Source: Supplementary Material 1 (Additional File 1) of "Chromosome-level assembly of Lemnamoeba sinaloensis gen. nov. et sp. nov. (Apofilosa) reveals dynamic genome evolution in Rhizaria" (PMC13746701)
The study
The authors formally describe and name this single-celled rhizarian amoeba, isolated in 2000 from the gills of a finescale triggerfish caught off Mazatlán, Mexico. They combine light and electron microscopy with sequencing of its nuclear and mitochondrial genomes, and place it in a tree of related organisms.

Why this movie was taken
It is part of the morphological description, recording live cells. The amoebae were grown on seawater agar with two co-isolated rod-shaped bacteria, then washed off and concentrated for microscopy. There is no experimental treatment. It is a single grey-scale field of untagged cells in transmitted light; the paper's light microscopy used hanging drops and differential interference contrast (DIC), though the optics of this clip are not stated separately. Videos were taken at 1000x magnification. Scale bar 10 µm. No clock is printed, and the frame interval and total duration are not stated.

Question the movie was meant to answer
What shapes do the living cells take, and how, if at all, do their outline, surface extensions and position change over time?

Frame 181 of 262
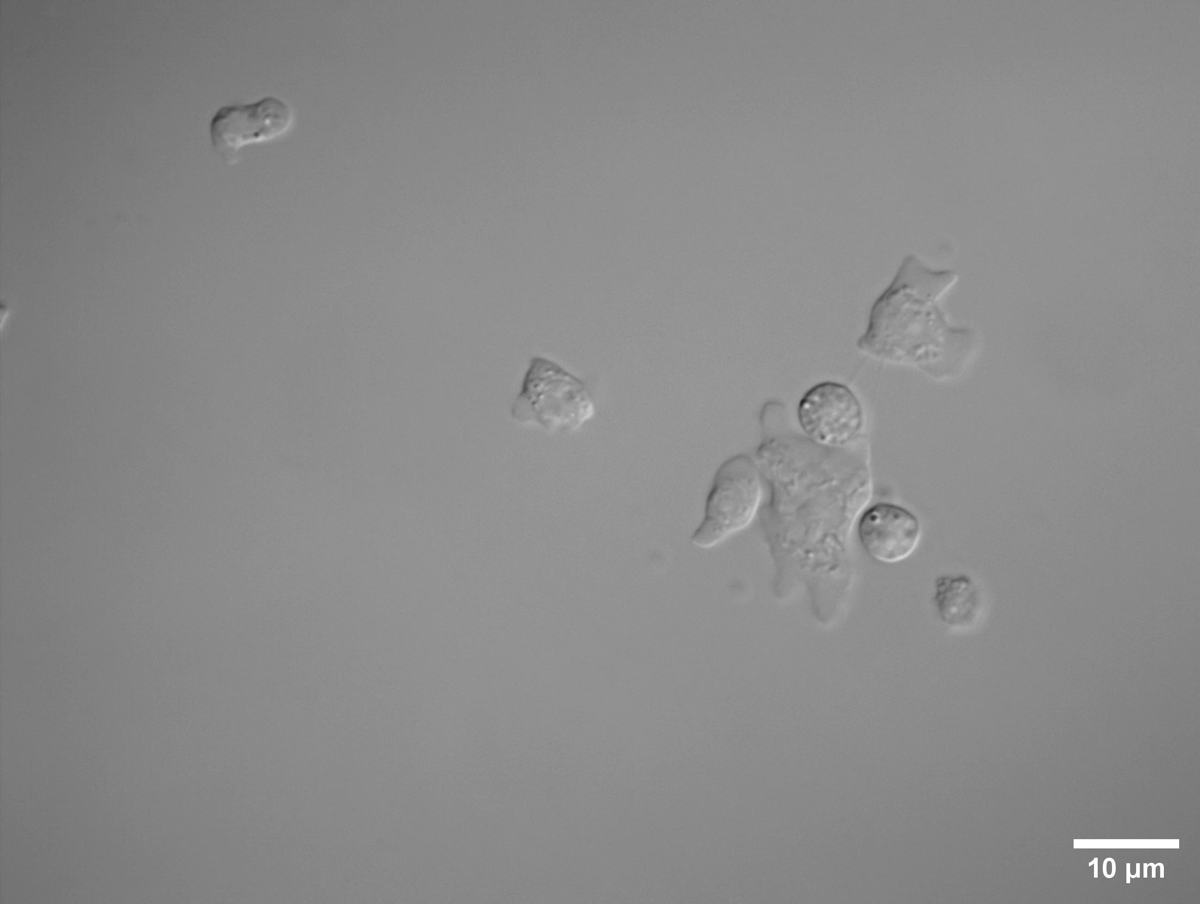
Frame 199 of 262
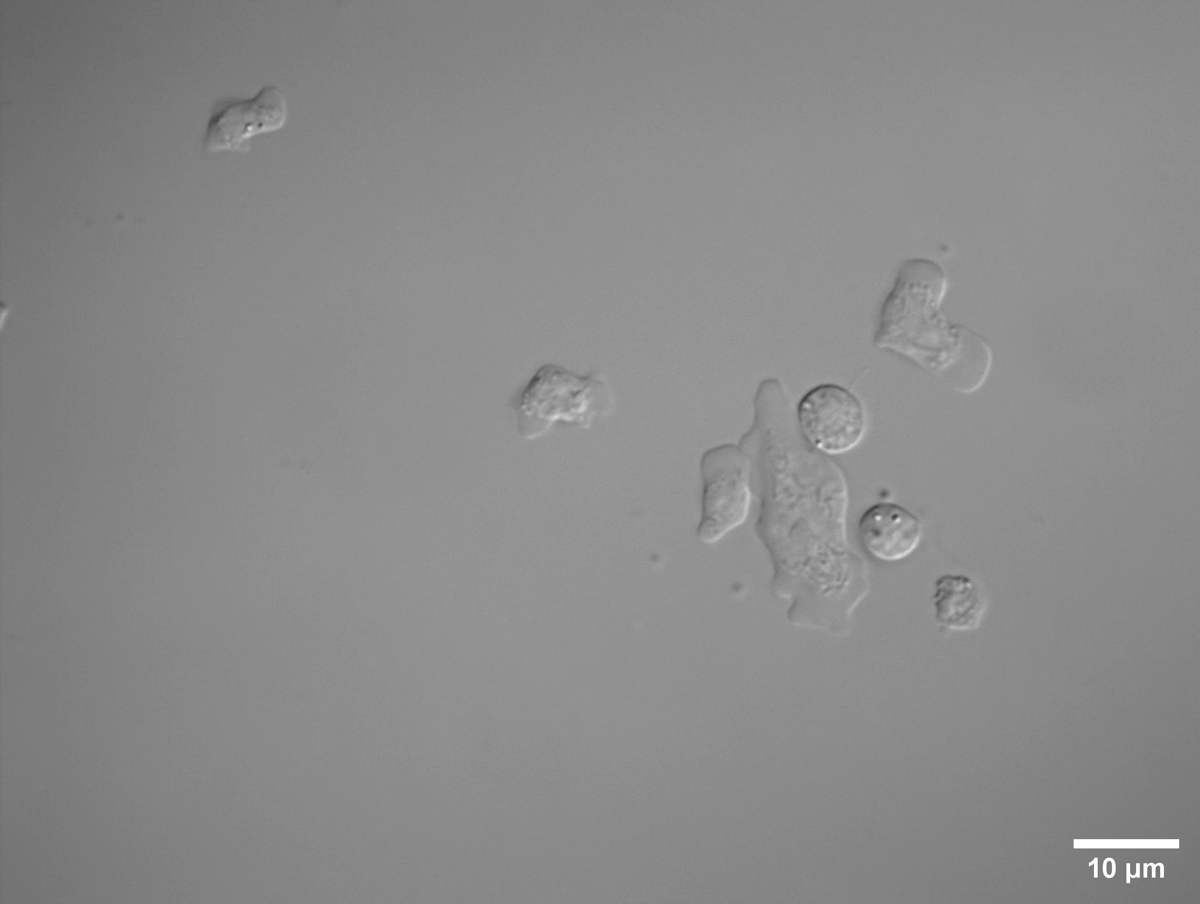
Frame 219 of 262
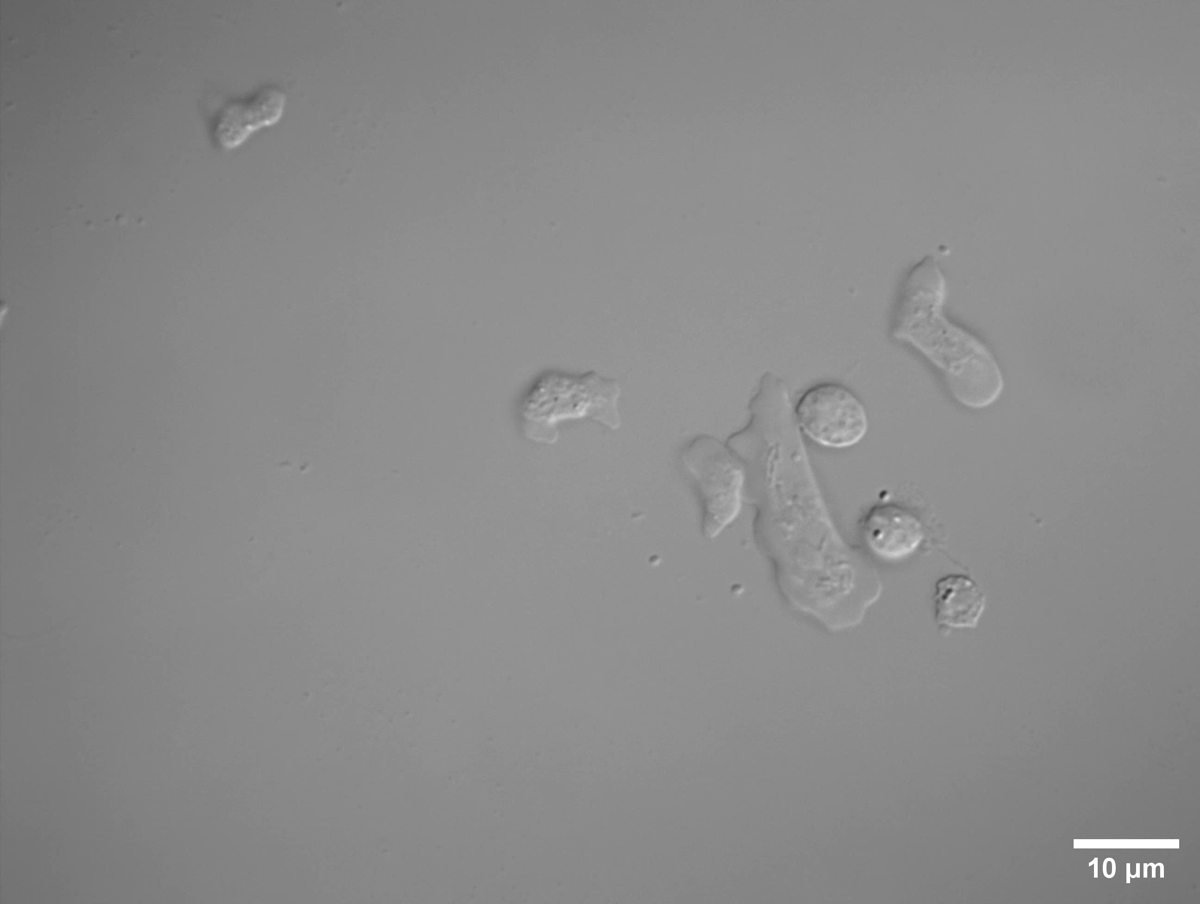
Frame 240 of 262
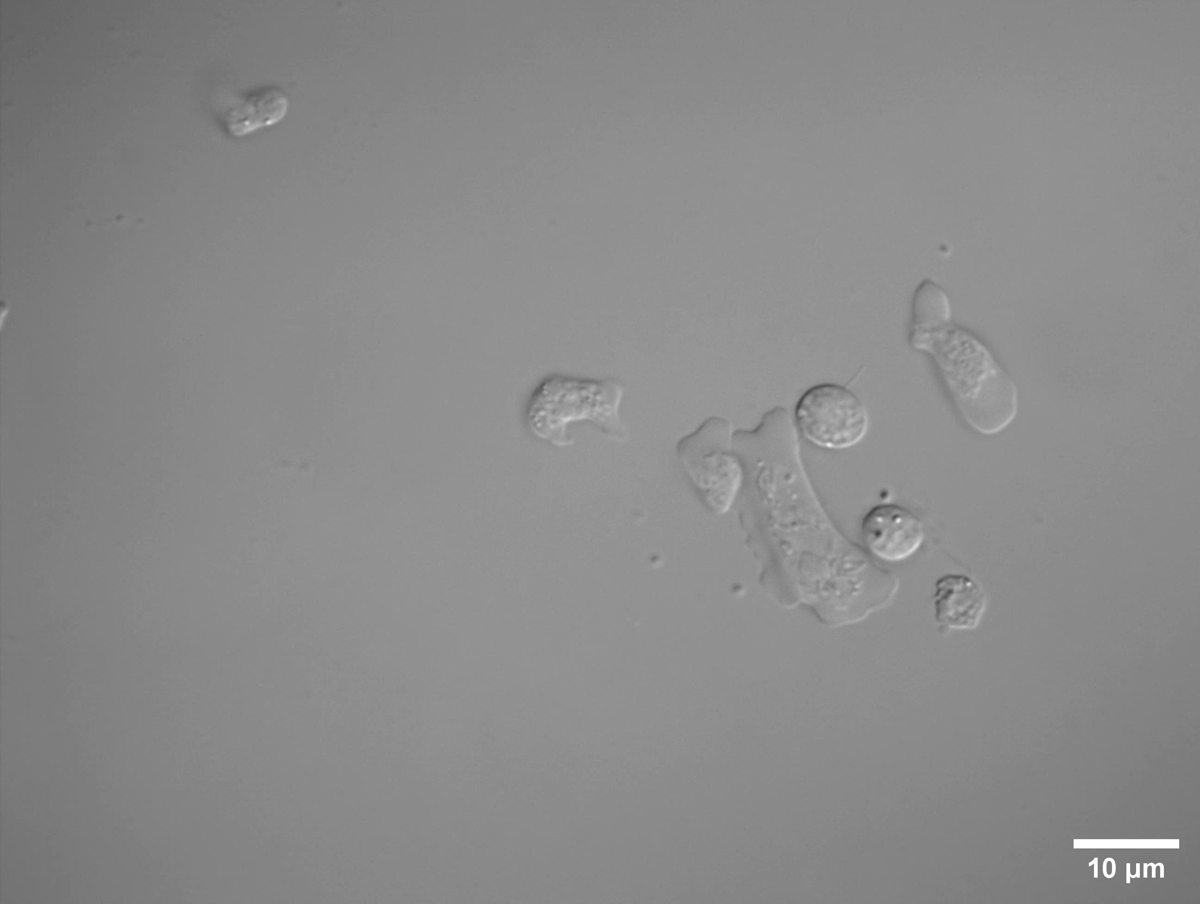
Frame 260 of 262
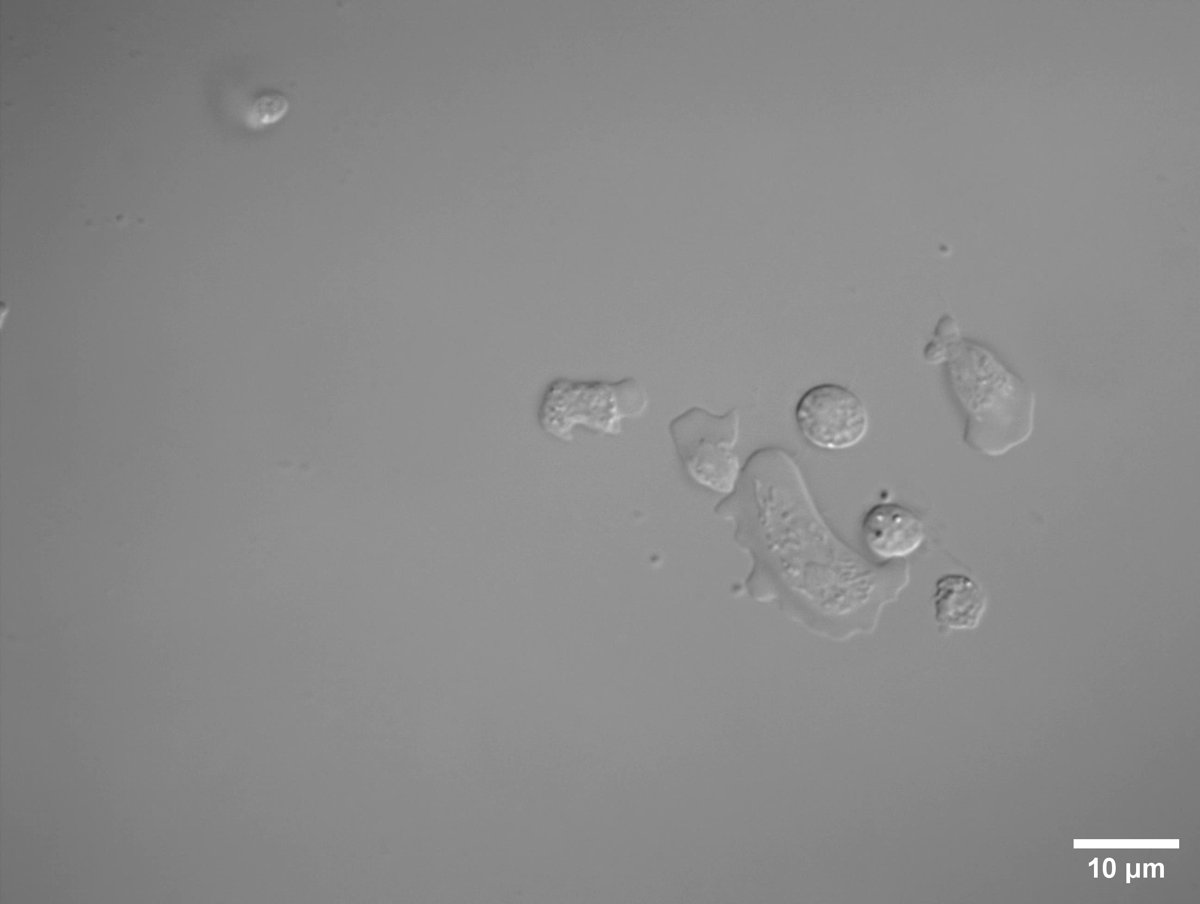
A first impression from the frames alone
The amoeba turns by forking its front, choosing one branch and converting the loser into a beaded tail. Seen: the clear front splits (about 181), granules enter both arms of a V (199), and one arm rounds and advances while the other narrows (219). The loser then clears of granules, gains a creased neck (240) and crumples into small clear beads (254-262). Meanwhile the old rear corner is absorbed, so the heading changes strongly by branch choice rather than by bending one front. The new tail resembles the rear knob of frame 1, so a knob could record an earlier abandoned front. Inference: cytoplasm is squeezed out of the losing arm by cortical contraction. Competition for cytoplasm or polarity signals, or simple ageing of one arm, would look the same. This is one event in one cell.

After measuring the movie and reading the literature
Amoeba turned as one front stalled and shrank
In one of four forks scored by eye, a marine amoeba turned by about 58 degrees as one branch advanced and the other stalled, lost its granules and shrank into half of a two-bead tail, while in the other three forks the losing branch simply merged back into the cell.

What goes against the idea comes first. The reader proposed that this amoeba turns by forking and converts the losing branch into a tail. Scoring clear forks by eye, the losing branch became tail in 1 of 4, in three cells. In the same cell earlier (48-97) the losing corner merged into the body; in the large amoeba a losing lobe merged into the flank; in the left-centre cell a losing lobe shrank beside the new front. One more lobe there is ambiguous. Of two tails seen forming, one had no preceding fork. No cause could be tested: there are no reporters, inhibitors, clock or second movie.

The single event is nevertheless real. In the central cell a cleft opens at about frames 157-166 and is deep by 181. Granules lie in both arms at 199-209. The upper tip stays put from 181 to about 227, then retracts about 5.9 µm by 262, while the lower tip advances about 8.8 µm over 181-262. Heading swings from +7° to -51°. Cell area falls only 7%. Granule texture in the losing arm relative to the body falls from 1.04 at 217 to 0.24 at 235, two sharp frames with similar body texture; the later rise to 0.76 is probably crease and bead edges.

Two details of the reading are wrong. The old rear corner is not absorbed: it becomes the lower bead, and only the upper bead is the losing arm. And the upper arm began as a peak at about 120-128 beside an existing lobe, overlapping it before the cleft formed. The frame 1 knob predates the film.

Best explanation: one of two coexisting lobopodia stalls and is withdrawn, and here it lay opposite the new front, so it ended at the rear. Contraction, competition and tethering are all untested. A thread joins the old rear corner to a round cell at 175-189, but none is convincing at the losing tip.

The paper describes lobopodia and adhesive uroids, not turning or tail origin, in the passages read. Fig. 1's image was unavailable twice; Supplement 5 has nothing on motility. The nearest work, on Dictyostelium, reports Y-shaped splits with one arm retracting and other splits in which the old pseudopod merges with the body. Neutrophil-like cells also retract a losing front, and bulbous uroids occur in other small amoebae.

What is left is one example of a losing front joining the old rear in a two-bead tail: a new case of a known kind.

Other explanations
1. Adhesion/tether, about 35% as a contributor. For: a thin thread joins the old rear corner to the round cell at 175-189; the paper describes adhesive uroidal filaments; the losing tip is stationary about 45 frames and pointed at 249-255. Against: no convincing thread at the losing tip after enhancement. Not excluded.

2. Ageing of one arm, about 15%. The losing arm's peak appeared at about 120-128, after the right lobe, so simple loss of the older arm is not favoured. Fronts overlapped at 140-160, so arm age is uncertain.

3. Contact with the debris particle near the losing tip (199-231), about 10%. The masks picked it up as touching or nearly so. The tip had already stalled by 181. Not excluded.

4. Focus artefact, under 5% for the main event. Focus shifts near 197 and 219-233, but shapes agree before and after, and clearing is seen between sharp frames 217 and 235.

5. Fragment shedding, under 5%. Area falls only 7% and both beads remain attached at 262.

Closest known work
Nearest: PMC2668753 (opened in passages), Dictyostelium. About 10% of pseudopod splits are Y-shaped with two equivalent extensions, one of which retracts while the other remains; most other splits end with the old pseudopod merging into the body. Same: both outcomes seen here. Differs: another supergroup; no loser described as becoming tail in the passages read.

PMC10150694 (opened in passages), HL60 neutrophil-like cells: competing fronts, late commitment, myosin accumulating at the losing front after the decision. Differs: fork forced by a channel, reporters used.

PMC12088397 (opened in passages): model of pseudopods competing for finite actin. Differs: a model.

PMC9307759 (opened in passages), Coronamoeba (Amoebozoa): bulbous, sometimes morulate uroid; turns by bulging at an angle. Differs: no losing branch as source.

PMC11673790 (opened in passages): uroid shape as a taxonomic character only.

PMC2920832, PMC2729408: seen in search only.

Left as new: one instance, in a newly described rhizarian, of a losing front joining the old rear in a two-bead tail. Not finding this in the open papers searched does not show it is unreported.

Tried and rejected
Rule that losing arms become tail: rejected as general here, 1 of 4 forks. Automated arm partition failed in many frames; arm areas and derived lengths are not used. Automatic rear-corner positions are wrong from 244 on; corner fate was judged by eye. Heading uses centroids only from frame 170, because masks merge with the cluster before then. A thread at the losing tip was sought and not convincingly found. A check's crop cuts off the top of the left-centre cell; whole-cell shape was taken from a check. The top-left cell makes lobes (38-128) but is defocused and was not scored. Fork scoring was by eye and not blind. Frame differences alternate small and large, so frame spacing may be uneven.

